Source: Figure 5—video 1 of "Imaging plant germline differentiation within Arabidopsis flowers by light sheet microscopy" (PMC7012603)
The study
The authors develop light sheet microscopy for live imaging of germline cells inside developing Arabidopsis thaliana flowers. Floral buds are detached, their sepals are removed to expose the anthers, and they are embedded in low melting point agarose in a capillary and filmed with 10x objectives.

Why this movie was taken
It tests whether the method is fast and sharp enough to follow chromosomes in male meiosis. The plants express HTA10:RFP, a fluorescently tagged histone H2A that marks chromatin; it is expressed in nuclei throughout the flower, so both pollen mother cells (the male cells that undergo meiosis) and surrounding somatic cells are labelled. One channel is shown in greyscale, in a single panel of an anther lobe. Images are 30 s apart; the printed clock runs from 0 to 9304 s (about 155 min). Scale bar 20 µm. Whether each frame is a single optical plane or a projection is not stated in the text available.

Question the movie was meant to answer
How do the chromosomes of pollen mother cells behave over time during meiosis, and how does the timing compare between cells across the lobe?

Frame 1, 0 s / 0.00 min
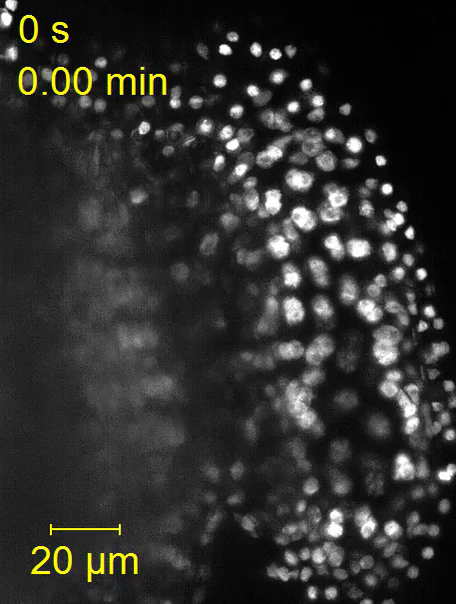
This anther lobe is built as nested cell layers around the pollen mother cells. Epidermis, endothecium and middle layer enclose the tapetum, which feeds the germline cells in the locule. Each pollen mother cell replicates its DNA once, pairs and recombines its homologues during a long prophase I, then divides twice to give four haploid nuclei. In other live imaging of Arabidopsis anthers, prophase I took at least 20 hours and everything from metaphase I to the end of meiosis II about six [PMC6559805], so 155 minutes at 30 s intervals could capture chromosome segregation and show whether neighbours divide together. Cytoplasmic channels between meiocytes are thought to help synchronise them.

HTA10:RFP marks chromatin in every layer, so cell identity must come from position and nuclear form. Compact nuclei about 4 µm wide along the lobe edge belong to epidermis and underlying wall. Many large, bright nuclei further in are paired or bilobed, which suggests tapetal cells, known to become multinucleate in Arabidopsis by dividing without cytokinesis [PMC6559805]. The dimmer, mottled nuclei about 6 µm wide, spaced apart in the lower interior, are probably pollen mother cells. Their chromatin still fills a rounded area, and I see no clear metaphase plate or separating sets, so late prophase I is plausible, but one frame cannot establish the stage.

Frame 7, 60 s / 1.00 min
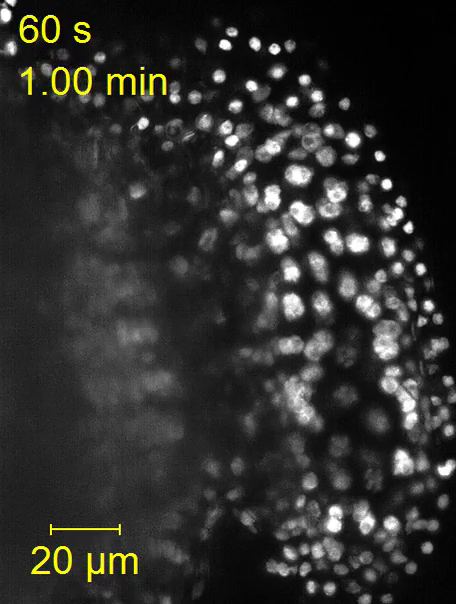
The meiocytes show no clear step of division in this minute. The dim nuclei I take to be pollen mother cells keep their spacing and their rounded, patchy chromatin, and none resolves into a metaphase plate or two separating sets. One near the top of that group looks smaller and more clumped than before. Condensing chromosomes could do that, but so could a slight change in the depth being imaged, so I would not call it an event yet.

The wall nuclei and the large paired nuclei, probably tapetal, also keep their shapes and their positions relative to each other. The whole lobe shifts together by a micrometre or so, which points to sample drift or slight tissue growth rather than nuclei moving inside cells. This stability fits a stage slower than chromosome segregation: in other plant cells, anaphase separation takes only minutes, so at 30 s intervals it should be caught in several frames when it comes.

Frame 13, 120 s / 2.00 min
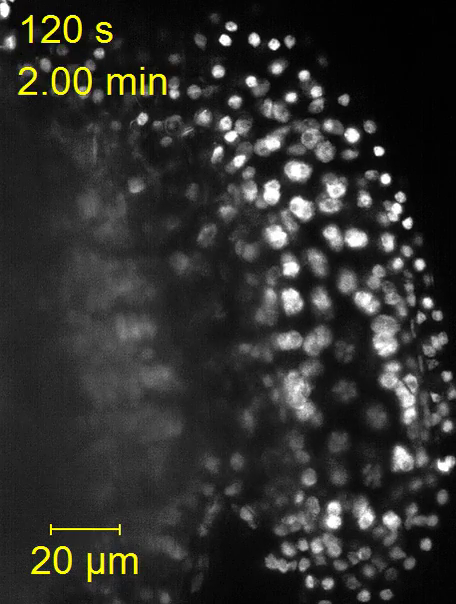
Several pollen mother cells now show chromatin in separate clumps around a darker centre, though none has begun to segregate it. The clumps are clearest in the uppermost dim nucleus, the one just below it and one near the lower end of the group, and they persist over successive time points, so they are probably real chromatin domains and not noise. Arabidopsis has five chromosome pairs, so a rosette of a few clumps could be bivalents condensing in late prophase I. Earlier prophase chromatin folded around a nucleolus could look similar, and I cannot count the clumps reliably. A small depth change as the whole lobe drifts could also have sharpened them, so this is not yet evidence of condensation in progress.

Neighbouring meiocytes still look more rounded and even, which could mean a slight difference in stage or only in focus. The probable tapetal nuclei keep their paired and bilobed forms.

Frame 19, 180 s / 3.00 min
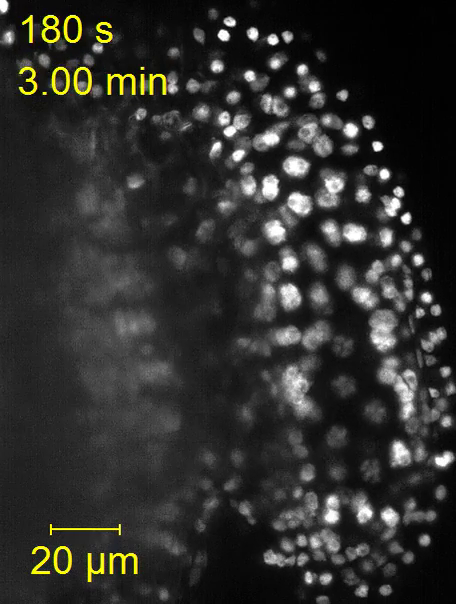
The pollen mother cells hold their stage through this minute, and more of them now share the same chromatin pattern. The dim meiocyte that lies nearest the outer tapetum, which looked fairly even at 2 min, now also resolves into clumps around a darker centre, as the upper two and the lower one already did. This weakens my earlier suggestion that neighbours differ in stage: the difference was probably focus, and the group looks more nearly synchronous. Separate clumps spread across a rounded area would suit bivalents near diakinesis, but I still cannot count five, and no cell has gathered its chromosomes onto a plate.

The large, probably tapetal nuclei keep their paired outlines, and several contain dark holes that are probably nucleoli, where histone-bearing chromatin is sparse. That fits interphase nuclei active in making ribosomes. All layers move together by about 1.5 µm, so the sample is drifting and the meiocytes are not rearranging.

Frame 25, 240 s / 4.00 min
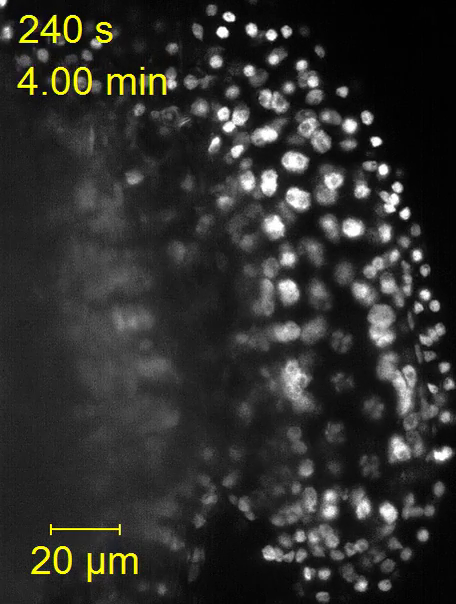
One pollen mother cell is beginning to condense its chromosomes abruptly. In the second meiocyte from the top of the group, the broad chromatin lobes seen at 3.5 min break up within half a minute into smaller, brighter bodies on a darker ground. Final compaction of bivalents at the end of prophase I would explain this, perhaps around nuclear envelope breakdown, though this marker does not show the envelope. The second-lowest meiocyte turns slightly granular, perhaps the first sign of the same step.

The other clear meiocytes have not followed. The uppermost one still resolves into about four or five broad lobes around a dark centre, and the outer and lowest cells keep similar lobes with darker gaps between them, which suits bivalents lying apart as in diakinesis. I still can't count five bodies in every cell. Focus contributes to the sharpness, since the lobe drifts by 1 to 1.5 µm and the faint meiocyte low in the group fades. It explains less well why one cell changes beside unchanged neighbours, and the probable tapetal nuclei keep their bilobed forms and dark nucleolus-like holes.

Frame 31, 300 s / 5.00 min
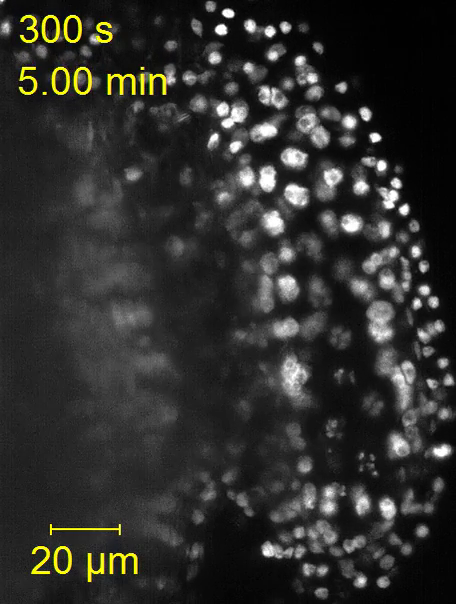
The abrupt condensation that began in one pollen mother cell at 4 min now appears in others. In the meiocyte near the lower end of the group, broad lobes give way within a minute, starting at 4.5 min, to small, bright, separate bodies on a much darker background. The cell just above it changes at the same time, and the second cell from the top, which led, completes the change. The neighbour nearer the outer tapetum and the uppermost meiocyte keep their broader lobes, so the cells are close in timing but not simultaneous, and the first to change lies in the middle of the group and not at its end.

Final compaction of bivalents, probably around nuclear envelope breakdown, would explain the shrinking bodies and clearer surroundings, though this marker does not show the envelope. The lowest cell seems to hold more than five bodies, perhaps because parts of one bivalent resolve separately. They form neither a plate nor two sets, so anaphase is not shown.

Focus is now a weaker explanation: the probable tapetal nuclei stay broad and bilobed while only certain meiocytes change.

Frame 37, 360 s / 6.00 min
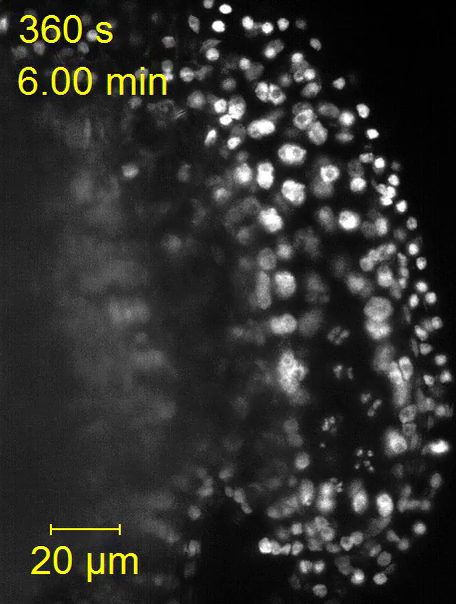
The two pollen mother cells that lagged a minute ago have now condensed as well, so the change has passed through all five clearly visible meiocytes within about two minutes. The cell nearest the outer tapetum starts to split its broad lobes at 5.5 min and now holds small, bright, separate bodies. The uppermost cell changes similarly but less fully, its lobes tightening with darker gaps between them. A shared rise in cell-cycle kinase activity, perhaps coordinated through cytoplasmic channels, could explain such close timing.

In the lowest cell, which changed early, the bodies stay spread out and have not gathered onto a plate, so its bivalents are probably only beginning to be captured by spindle microtubules, which this marker does not show. Higher in the locule, dim nuclei remain diffuse; they may be later meiocytes or lie out of focus. The probable tapetal nuclei change only by drift, so the condensation is specific to the germline cells.

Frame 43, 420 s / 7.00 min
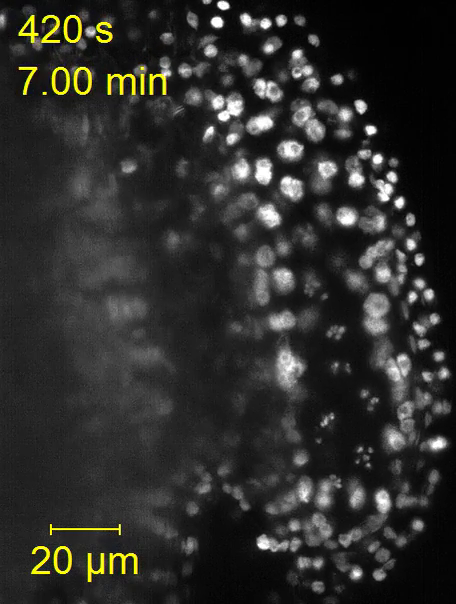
The condensation step is now spreading up the locule. A pollen mother cell above the original five, a diffuse, mottled nucleus at 6 min, turns patchier by 6.5 min and by 7 min holds small separate bodies, one lying apart from the rest. The next dim nucleus higher up is only becoming mottled. This supports reading at least one of those diffuse nuclei as a later meiocyte, not merely an out-of-focus one. The lowest cells changed by about 5 min and this one, some 50 µm away, about two minutes later, so timing looks graded along the lobe. The grading is loose, because the first cell of all to change, at 4 min, lies above three that changed later. A cell-cycle signal spreading through cytoplasmic channels, or a pre-existing age gradient with some scatter, could produce that.

In the second-lowest of the five, the bodies now lie closer together along an oblique line, perhaps early gathering by the spindle, while the lowest cell's remain spread in a ring. No set has separated. The probable tapetal nuclei stay broad and bilobed.

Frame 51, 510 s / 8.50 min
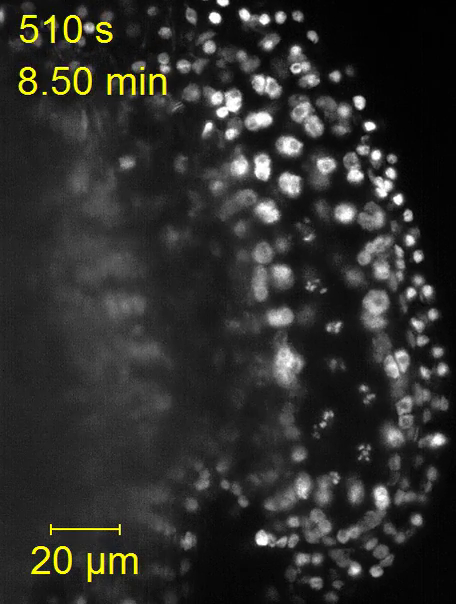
The abrupt condensation step has now reached the next pollen mother cell up the locule. Its chromatin was only mottled at 7.5 min, starts to break up by 8 min, and by 8.5 min forms small bright bodies on a darker background. It lies about 65 µm from the lowest meiocyte, which changed near 5 min, so the delay still lengthens up the lobe. The sequence fits either a spreading cell-cycle signal or a pre-existing age gradient; timing alone cannot separate them.

In the earlier cells, bivalents may be starting to congress. The lowest cell's open ring has tightened into a closer cluster, and the uppermost of the original five is also more compact. Spindle microtubules probably drive this, though they are unlabelled and rotation or focus could contribute. The second-lowest cell still has bodies apart from its main group, so gathering is incomplete, and I see no clear metaphase plate or anaphase. The probable tapetal nuclei remain broad and bilobed.

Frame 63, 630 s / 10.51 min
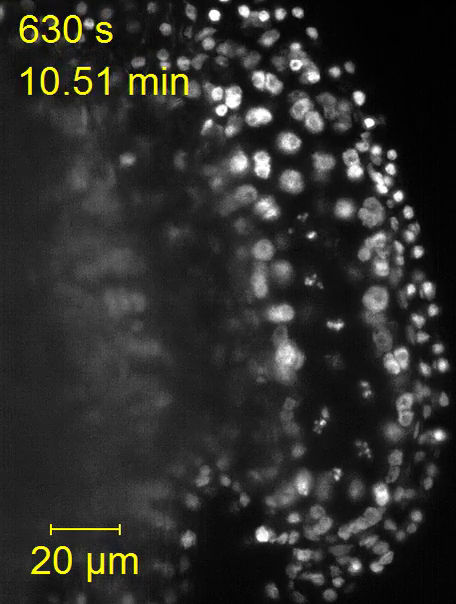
The pollen mother cells are moving from condensation towards alignment, unevenly. In the uppermost of the original five, the separate bodies draw into a short, bright bar about 5 µm long by 10.5 min. This is the best candidate so far for bivalents gathering at a metaphase I plate seen edge-on, probably under tension from unlabelled spindle microtubules, though its outline is still lumpy.

The lowest cell, which condensed earlier, still has scattered bodies, so the tightening I described at 8.5 min was not sustained and may have been rotation or focus. Alignment therefore does not simply follow the order of condensation, unless differing spindle orientations hide plates seen face-on.

The last cell to condense, highest in the locule, now has sharper bodies, one bright and lying 5–6 µm from a dimmer group. These groups look unequal, which suits unaligned bivalents better than anaphase. Slight blurring of one probable tapetal nucleus suggests some depth shift, but the tapetum shows no comparable condensation.

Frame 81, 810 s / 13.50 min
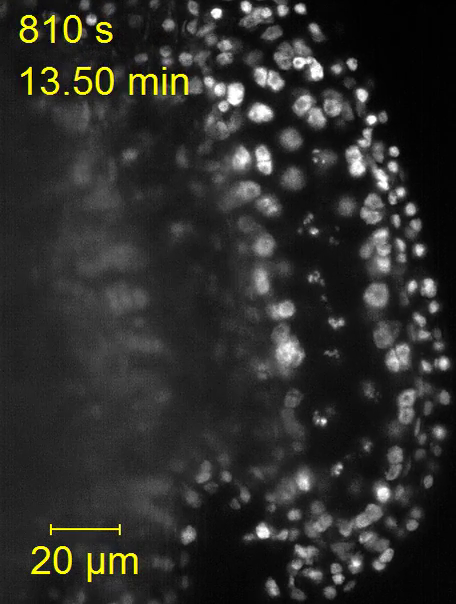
The condensation step may now have reached a meiocyte still higher in the locule. There, small bright bodies appear at the inner edge of a diffuse nucleus by 11.5 min and become a scattered cluster by 12 min that persists. It lies about 85 µm from the lowest meiocyte, so its timing would extend the gradient up the lobe. However, diffuse signal remains beside the bodies, so they could instead belong to a condensed cell coming into focus next to a tapetal nucleus.

Alignment remains incomplete. The bar in the uppermost of the original five becomes bent and lumpy, so the metaphase I plate I proposed was premature or has rotated. In the cell that condensed at 8.5 min, the bivalents are still spread out, and no meiocyte shows anaphase.

A depth shift confounds comparison: the lowest meiocyte and its upper neighbour dim, another condensed group sharpens below the bent bar, and some probable tapetal nuclei also fade.

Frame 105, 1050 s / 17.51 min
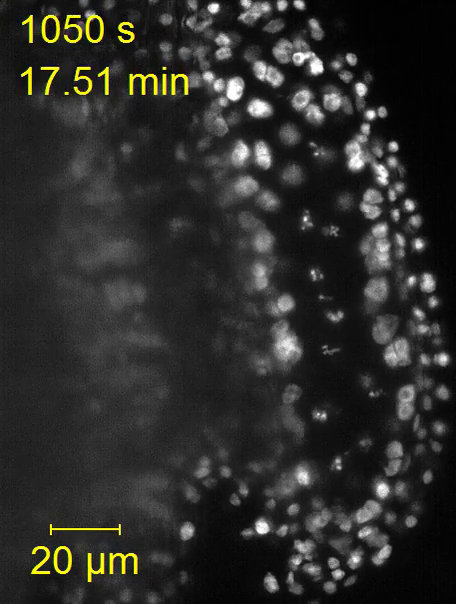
The pollen mother cells are in a slower phase, probably prometaphase I. Condensation took about a minute, but more than ten minutes later the bivalents in the first cells to condense still form no stable plate and no sets have separated. In the cell that condensed at 8.5 min, scattered bodies draw by about 15.5 min into an uneven column some 6 µm long. Spindle microtubules capturing and orienting bivalents would explain this, though they are unlabelled. Two cells lower in the locule hold flatter, elongated groups, possibly forming plates seen edge-on.

Beside the column, faint bodies sharpen into a separate cluster about 7 µm away. The dimmer group I assigned to that cell at 10.5 min may therefore have belonged to a neighbouring meiocyte.

Higher up, three diffuse nuclei remain uncondensed between the main group and the topmost small bodies, which persist. If they are meiocytes, a smooth timing gradient is too simple; they could also be out-of-focus tapetal nuclei.

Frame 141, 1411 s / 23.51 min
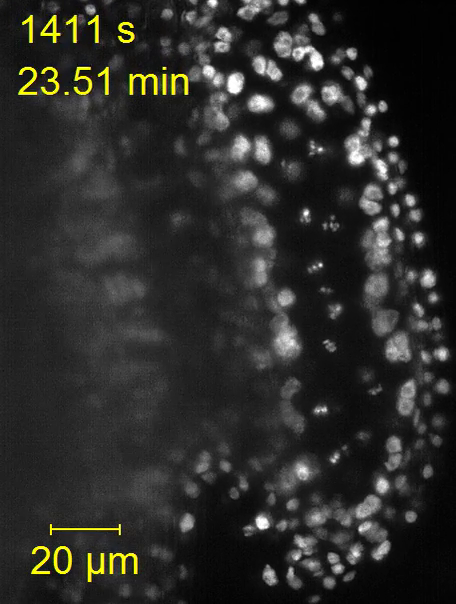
Spindle attachment is probably organising the bivalents in several pollen mother cells, each at its own pace. In the meiocyte that condensed near 7 min, a lumpy group becomes an oblique row of three bodies by 19.5 min and keeps that form. The second-lowest meiocyte holds a compact bar about 4 µm long from 18.5 min onward, now the best candidate for a metaphase I plate seen edge-on. The cell that condensed at 8.5 min also draws its column into a tighter cluster.

Its neighbour does not line up: it opens into a ring of about five or six bodies, close to the five bivalents expected. This could be unaligned bivalents or a plate tilted toward us. No cell shows two sets separating.

Higher up, the topmost small bodies resolve into a fuller cluster, and the diffuse nucleus beside it gains bright specks at one edge from about 20 min. That could be delayed condensation, but its persisting haze also suits a condensed neighbour coming into focus.

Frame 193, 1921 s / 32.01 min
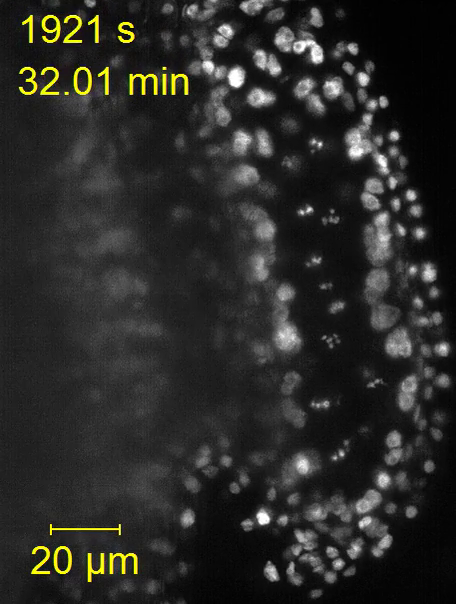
The pollen mother cells are still orienting their bivalents, probably in prometaphase I or early metaphase I, and none has separated two sets about 27 min after the first condensation. In the meiocyte that condensed near 7 min, the oblique row swings toward the lobe's long axis by 26 min, then becomes lumpy and lies more crosswise by 32 min. The column in the cell that condensed at 8.5 min also turns crosswise. Such turns could reflect spindle rotation or repeated chromosome attachment and correction, but the spindle is unlabelled.

The second-lowest meiocyte's bar lengthens from about 4 to 6 µm as its bodies loosen, so my metaphase plate reading was premature, unless the plate tilted. A mid-locule meiocyte opens into a ring of about five or six bodies by 29.5 min, suiting separate bivalents or a plate seen face-on. The spindle checkpoint, known to delay anaphase until attachments are sound, may explain the wait.

The specks beside the upper diffuse nucleus sharpen, then fade, so its stage remains unresolved.

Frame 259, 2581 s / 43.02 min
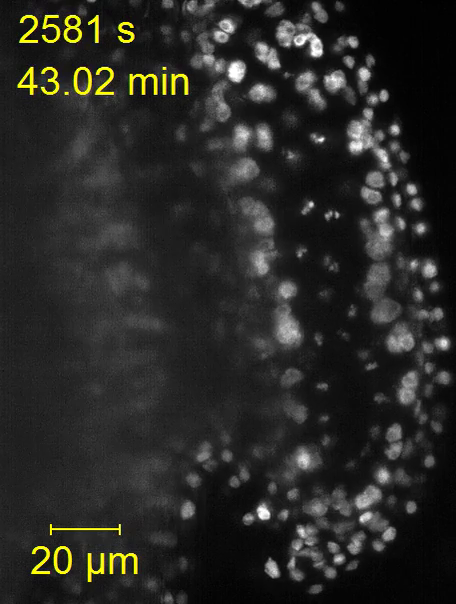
The pollen mother cells are entering anaphase I, pulling homologous chromosomes apart. By 36.5 to 37.5 min the lowest meiocyte and the two above it replace single groups with two facing sets, still close together. The mid-locule cells follow at about 38.5 to 39.5 min, and the meiocyte that condensed near 7 min opens into two sets by about 40 min. By 43 min six paired sets lie roughly 7–10 µm apart, each smaller and dimmer, as expected when the chromatin is halved.

Anaphase climbs the locule roughly as condensation did, and four cells that can be followed through both steps part their homologues about 31 to 33 min after condensing. A shared delay, probably ending as the spindle checkpoint releases the machinery that cleaves arm cohesin, would preserve that offset.

Higher up, three cells still hold single groups. One, formerly a ring, forms a crosswise row by 37.5–39.5 min, probably a metaphase I plate, then loosens slightly without clear separation. The topmost also draws into a short crosswise bar by about 40 min. The diffuse nucleus beside it remains unresolved.

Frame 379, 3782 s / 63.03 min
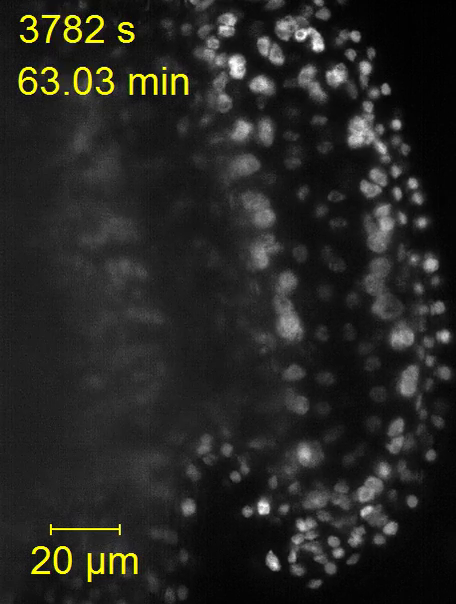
The upper pollen mother cells have now completed anaphase I, and the germline is passing through telophase I into what is probably interkinesis. The topmost meiocyte opens into two sets at 45 min, and so does the site of the diffuse nucleus beside it, which therefore held or overlay a meiocyte. The two cells just below them separate slightly later, at about 46 and 47 to 47.5 min, so the order up the lobe is not strict. The last of these condensed near 8 min, so it waited about 39 min, longer than the lower cells. Facing sets in the topmost cell move from about 3 to 8.5 µm apart between 46 and 49.5 min, then compact into small flat bars by about 53 min.

Decondensation then also climbs the locule. Lower and mid-locule sets round up by about 53–56.5 min, while the upper bars stay compact until about 59.5 min. By 63 min most sets are dim, smooth ovals about 4 µm wide, some with a darker centre. Nuclear envelopes are probably re-forming as kinase activity falls partway, though neither is labelled. The tapetal nuclei lose little brightness, so loosening chromatin explains the dimming better than bleaching.

Arabidopsis meiocytes are known to delay cytokinesis until after meiosis II, so each pair probably still shares one cytoplasm.

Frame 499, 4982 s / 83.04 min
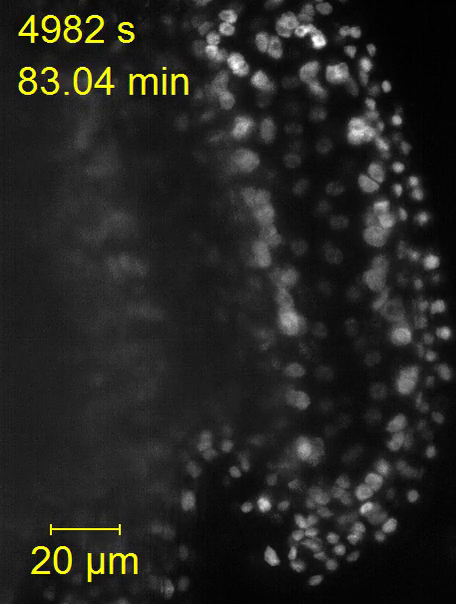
The pollen mother cells spend these 20 minutes in interkinesis, the pause between the two meiotic divisions, and none starts meiosis II. No set breaks back into small bright bodies or lines up on a plate. Instead decondensation finishes in the upper locule: nuclei that were small, flattened ovals at 63 min become rounder, smoother and dimmer by about 73 min, widening from roughly 4 to 5 µm, then change little. The latest cells to divide thus come to resemble the lower meiocytes, which had already rounded.

The swelling probably reflects nuclear envelopes re-forming and importing protein, though neither is labelled. In other work, cells hold enough kinase activity here to block another round of DNA replication; histone signal cannot test this.

Some upper pairs move perhaps a micrometre or two further apart, possibly pushed by the microtubules and organelles known to band between them in Arabidopsis. One partner fades, probably leaving focus. The tapetal nuclei stay stable.

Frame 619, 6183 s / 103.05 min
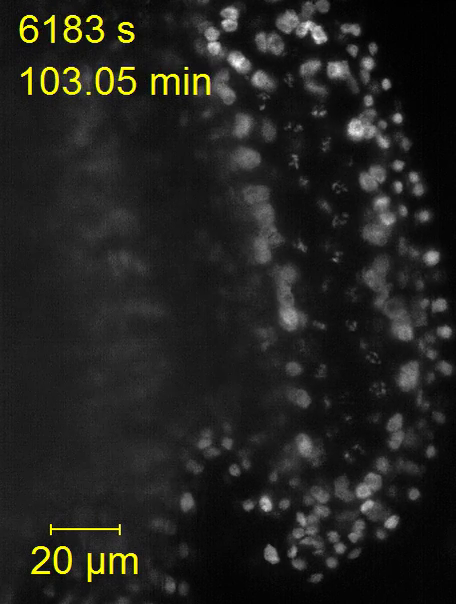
The pollen mother cells have left interkinesis and entered meiosis II. Their smooth, dim nuclei break into small bright bodies again, first in the lower locule from about 85 to 86.5 min, in the middle by about 87.5 min and in most upper cells between 92 and 95 min. Rising cell-cycle kinase activity probably recompacts the chromosomes and dismantles the nuclear envelopes, though neither is labelled. The lag from the lower to the upper locule is roughly 7 to 9 min, similar to that at anaphase I, so the timing difference has survived a whole division. An inherited age difference or repeated signal spread could explain that.

Each cell still keeps two separate groups. Several open into clusters or rings of about five bodies, close to the five chromosomes, each of two sister chromatids, expected per set. Some groups form short rows by 103 min, but most remain scattered, suggesting prometaphase II, and none has separated its sisters. One hazy upper nucleus may be lagging or out of focus. The tapetal nuclei stay broad and uncondensed.

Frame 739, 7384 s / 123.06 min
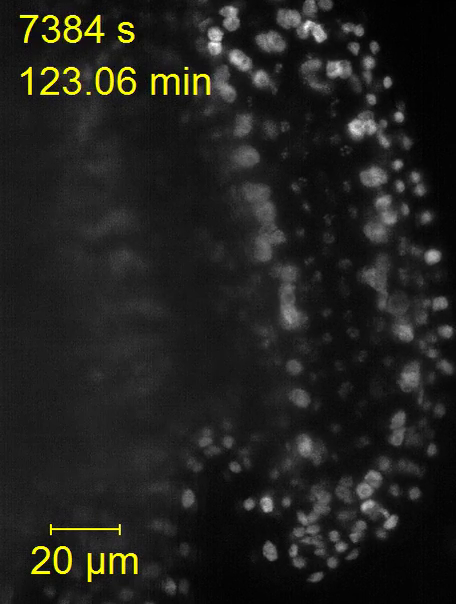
The pollen mother cells complete their second division, separating sister chromatids in anaphase II and passing into probable telophase II. The lower locule goes first: clusters still grouped at 107.5 min split at about 108.5–109.5 min and become many smaller, dimmer sets by 113 min. Middle cells follow closely, by about 109–111 min, while the upper cells hold bright short rows longer, one splitting at about 115.5 min and the rest at 117–118.5 min into faint rings or paired clusters. A lag of roughly 10 min up the lobe thus persists through both divisions. Separation follows recondensation by about 22–24 min, sooner than the 31 min or more in meiosis I; bivalents had to be oriented then, but only sister pairs now.

By 123 min lower sets are smooth, dim ovals about 3 µm wide, suggesting decondensation and probably new envelopes, while upper sets remain speckled. Each set should carry one chromatid of each of five chromosomes. Four sets per cell are expected, but some probably lie outside the focal plane. Most tapetal nuclei change little in brightness over this interval, so bleaching explains little of the dimming. New cell walls are unlabelled, so cytokinesis remains untested.

